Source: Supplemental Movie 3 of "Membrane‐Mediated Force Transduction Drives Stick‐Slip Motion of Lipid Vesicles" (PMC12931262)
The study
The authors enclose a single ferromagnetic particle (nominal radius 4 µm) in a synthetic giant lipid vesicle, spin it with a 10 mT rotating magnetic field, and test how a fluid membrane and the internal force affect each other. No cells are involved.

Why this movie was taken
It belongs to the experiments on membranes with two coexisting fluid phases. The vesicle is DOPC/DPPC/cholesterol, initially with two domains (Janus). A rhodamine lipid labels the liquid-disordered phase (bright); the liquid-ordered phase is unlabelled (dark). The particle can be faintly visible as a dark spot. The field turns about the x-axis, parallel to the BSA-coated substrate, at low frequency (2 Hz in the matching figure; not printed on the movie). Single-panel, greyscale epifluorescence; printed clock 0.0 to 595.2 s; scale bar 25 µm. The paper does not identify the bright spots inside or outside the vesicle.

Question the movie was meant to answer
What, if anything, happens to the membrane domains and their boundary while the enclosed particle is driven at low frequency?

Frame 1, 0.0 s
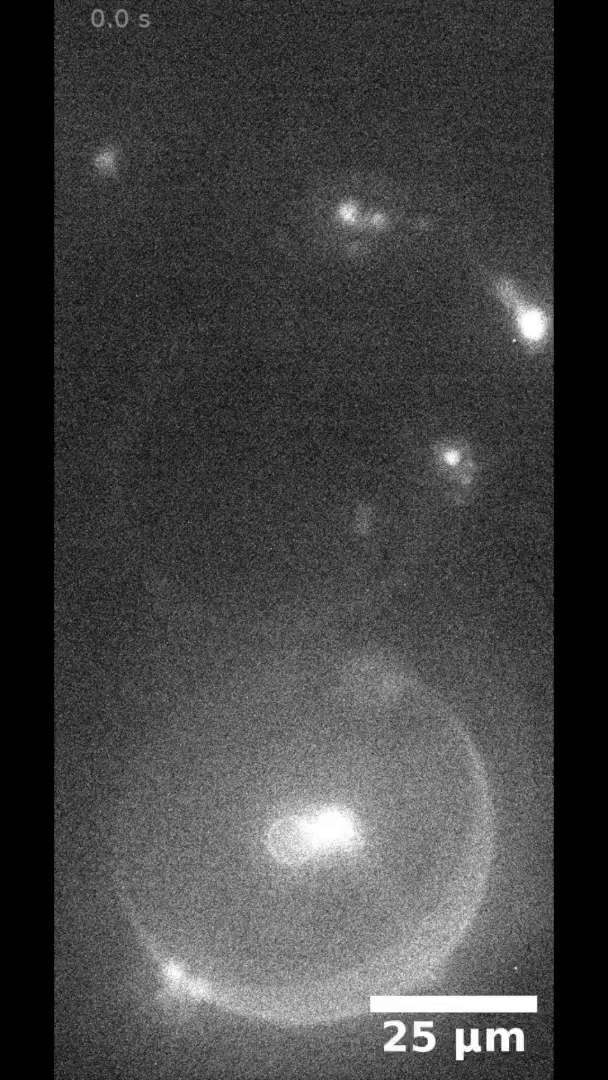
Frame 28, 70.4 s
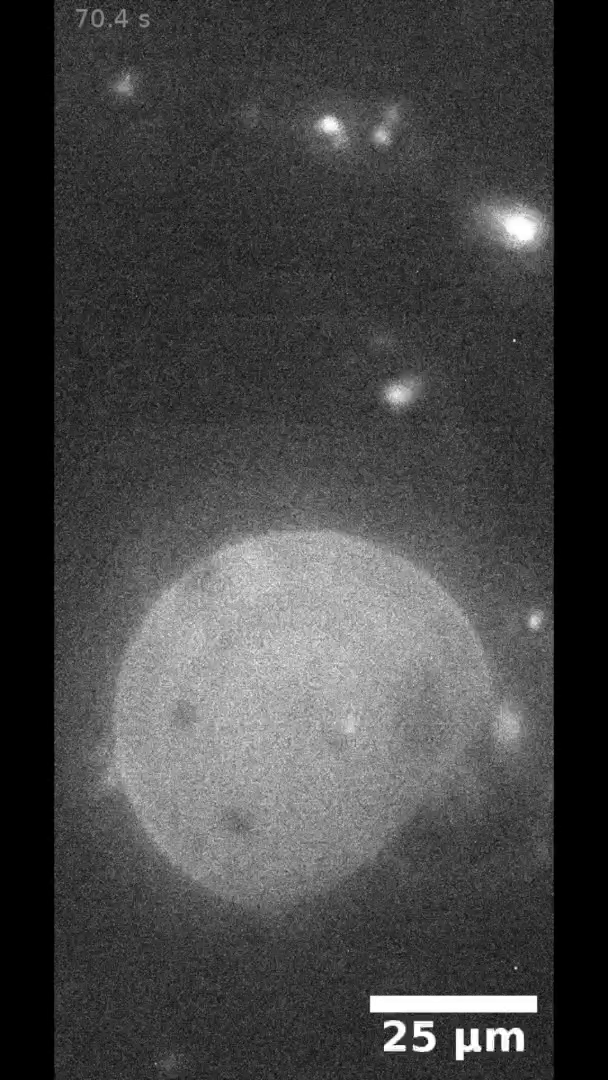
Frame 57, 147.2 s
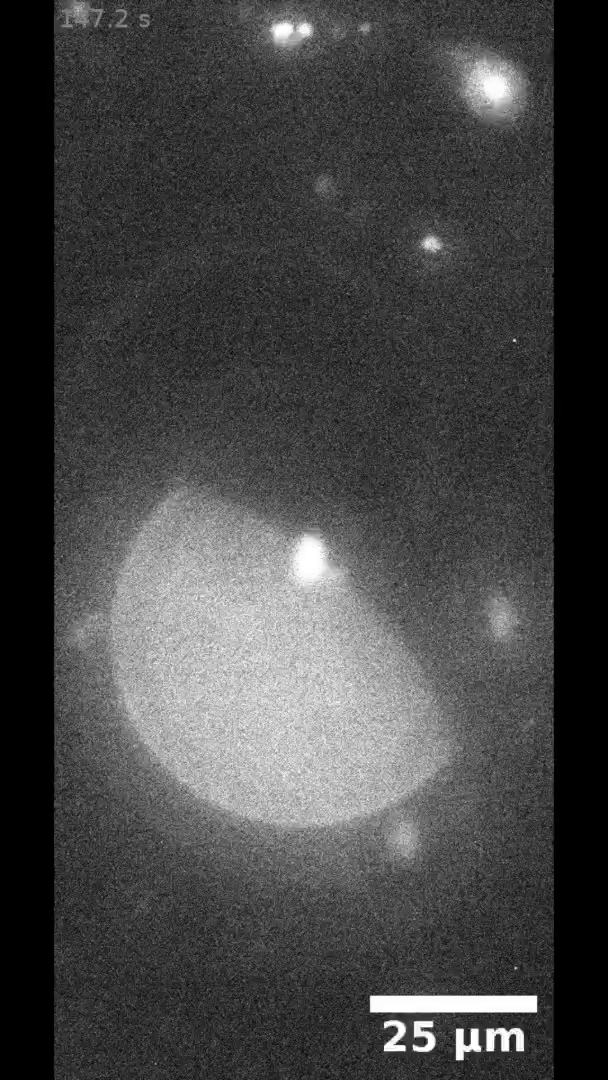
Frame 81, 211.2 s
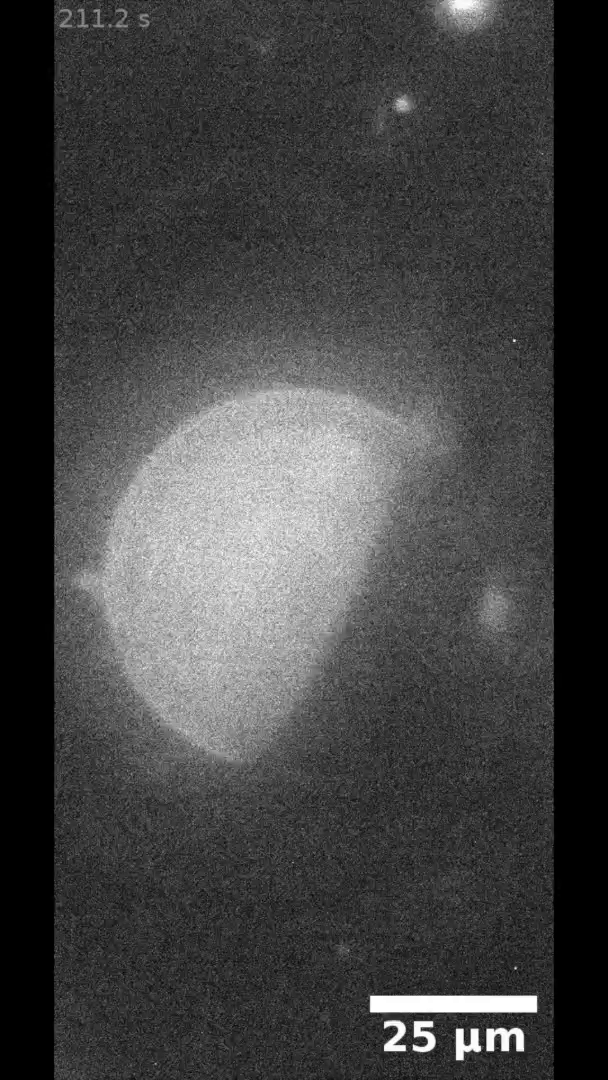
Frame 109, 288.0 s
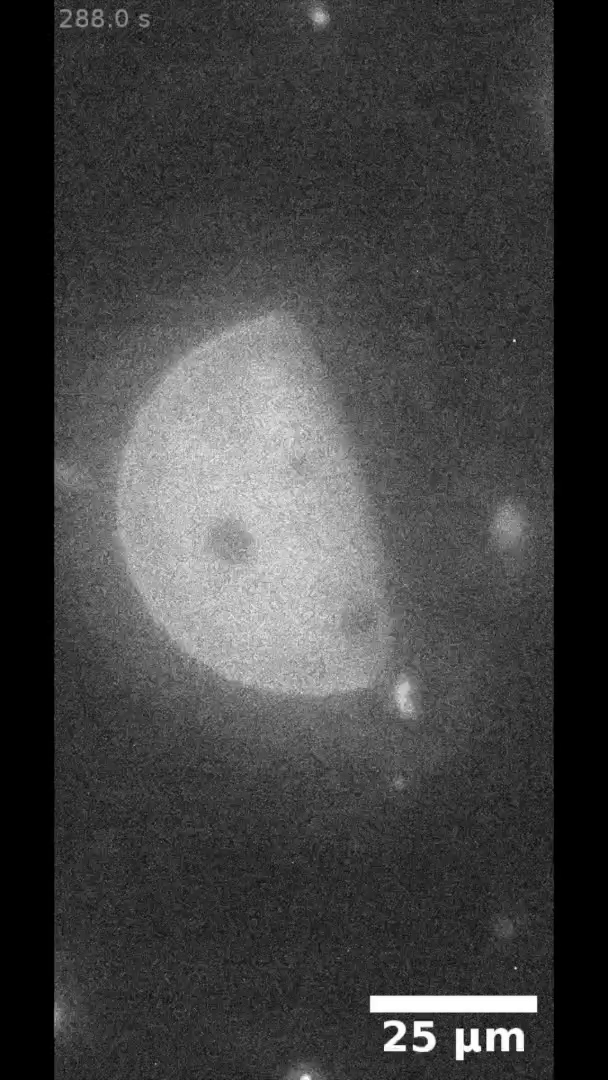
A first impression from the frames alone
The two large domains reorient until each sits over one end of the rotation axis and the border lies along the flow. Seen: the border first sweeps across the whole face (disordered phase nearly everywhere at about 45 s, a crescent at 122-128 s). From about 211 s it stays near-perpendicular to the field axis. Its greatest tilt falls with each half-turn, from nearly 60° to about 27°, 15° and 6-7°. Neither large domain breaks up. Known: line tension favours one short border but gives it no preferred orientation on a sphere, so the alignment needs another cause. Inference: the driven membrane may form two flow cells with a fast band between them, and each phase may come to occupy one cell with the border along the band. Forcing would then sort the phases in space rather than mix them.

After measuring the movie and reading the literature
Spinning particle lines up a vesicle's two halves
In one lipid vesicle whose membrane is split into two fluid phases, a slowly spinning particle inside turns the border until it lies across the spin axis, as the authors already report; the border then keeps rocking, and a membrane spot circles inside the labelled phase.

What cannot be tested comes first: this is one vesicle, without field-off, reversal or a turned field axis, the particle was not tracked, and the unlabelled phase is dark.

In this vesicle (1 of 1) the border starts roughly along the field axis and ends across it. Its tilt from the perpendicular is near 88° at 19 s and 45-62° at 70-102 s, then swings to +25°, -16° and +5°. The first reader's numbers are right for frames 1 to 137, and neither large domain breaks up.

Beyond that window the damping fails. The swing goes to -8° near 410 s, then +13° at 506 s and -11°, still growing, at the end. The border's sideways offset rocks with it, a quarter-cycle apart (lag 38 s, r = 0.89).

A first draft of this report described a tilted cap carried rigidly round the field axis. A new measurement contradicts that. One dark spot in the labelled phase stays on the near face and makes a closed circuit in about 204 s, up on the border side and down near the rim. Rigid turning about the field axis would have taken it out of sight. A second spot nearer the border rises about 2.5 times faster. This favours part of the reader's idea, a flow cell inside one phase with faster flow toward the border. It is one loop of one spot, the next pass followed a different path, and the second cell is unseen. A cap turning about an axis tilted toward the viewer would look similar.

The authors' account is a torque from viscous stress against line tension that rotates the boundary toward the equator. They report vortex-like defect tracks in another vesicle, so the flow cell is expected. Alignment with a particle spinning in place suggests that a vortex pair is not essential. The images do not decide the cause.

The main finding is the paper's own. The supplement's caption for this movie says that domains tilt until their boundary is perpendicular to the rotation axis. Fig. 4A shows apparently the same vesicle, Fig. S3B a polymer-free one, Fig. S5A the changed field axis, and Fig. S4 a diagram of 70 vesicles, in which some at 1-2 Hz show neither outcome and some a belt. At 5 and 10 Hz, two of two movies show a belt.

The nearest other paper opened has an alga driving four membrane vortices in a liposome, without alignment of two large phases in the passages read. What remains new is modest: rocking that regrows, and a circulating spot, in one vesicle.

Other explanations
1) The reader's two flow cells, one phase held in each: about 40% as a main cause, raised from my first draft. For: one spot closes a loop inside the labelled phase and the spot nearer the border is faster; paired vortices are reported for an equatorial particle. Against or missing: the second cell lies in the unlabelled phase and was not seen; the loop is not steady; a particle spinning in place also aligns the border. It overlaps with the authors' torque, so the two are not exclusive. 2) Rigid rotation of the whole membrane about the field axis: excluded. The spot would be hidden on the far side for about half a turn, yet it stays on the near face and returns on it; such rotation would also keep the tilt to the axis constant. This corrects my first draft, which described a cap carried round the field axis. A cap turning about an axis tilted toward the viewer is not excluded. 3) Gravity or substrate: about 5%; no field-off control is shown, but Fig. S5A follows the field axis. 4) Imaging artefact: under 2%; repeated frames are video padding and overlays follow the border.

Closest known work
PMC12931262 (opened; source): same alignment, apparently the same vesicle, a diagram of 70 vesicles, a mechanism, and vortex-like defect tracks in another vesicle. Left as new: the time course with rocking and regrowth, and the circulating spot in a two-phase vesicle, n = 1. PMC13333194 (opened passages): an alga inside a liposome drives four membrane vortices, tracked by small domains; same kind of flow from an internal driver, but no alignment of two large phases in the passages read. PMC13706962 (opened passages): simulated two-phase vesicle in external channel flow; no rotation axis. PMC11811682 (opened passages): domains placed by confinement with flow stopped. The source's refs 18, 19 (domains in external flow) were not found in the open collection, so were not read.

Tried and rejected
Full two-hemisphere intensity fit: cap-size parameter ran to its bound; only starting positions kept. Contour and circle search at R = 93 px returned nothing; radius remeasured and border tracked by gradient. First spot detector latched mostly onto the border; replaced by nearest-neighbour tracking with overlay. Rejected: monotonic damping beyond 416 s, and my own first reading of rigid carrying of the cap round the field axis.

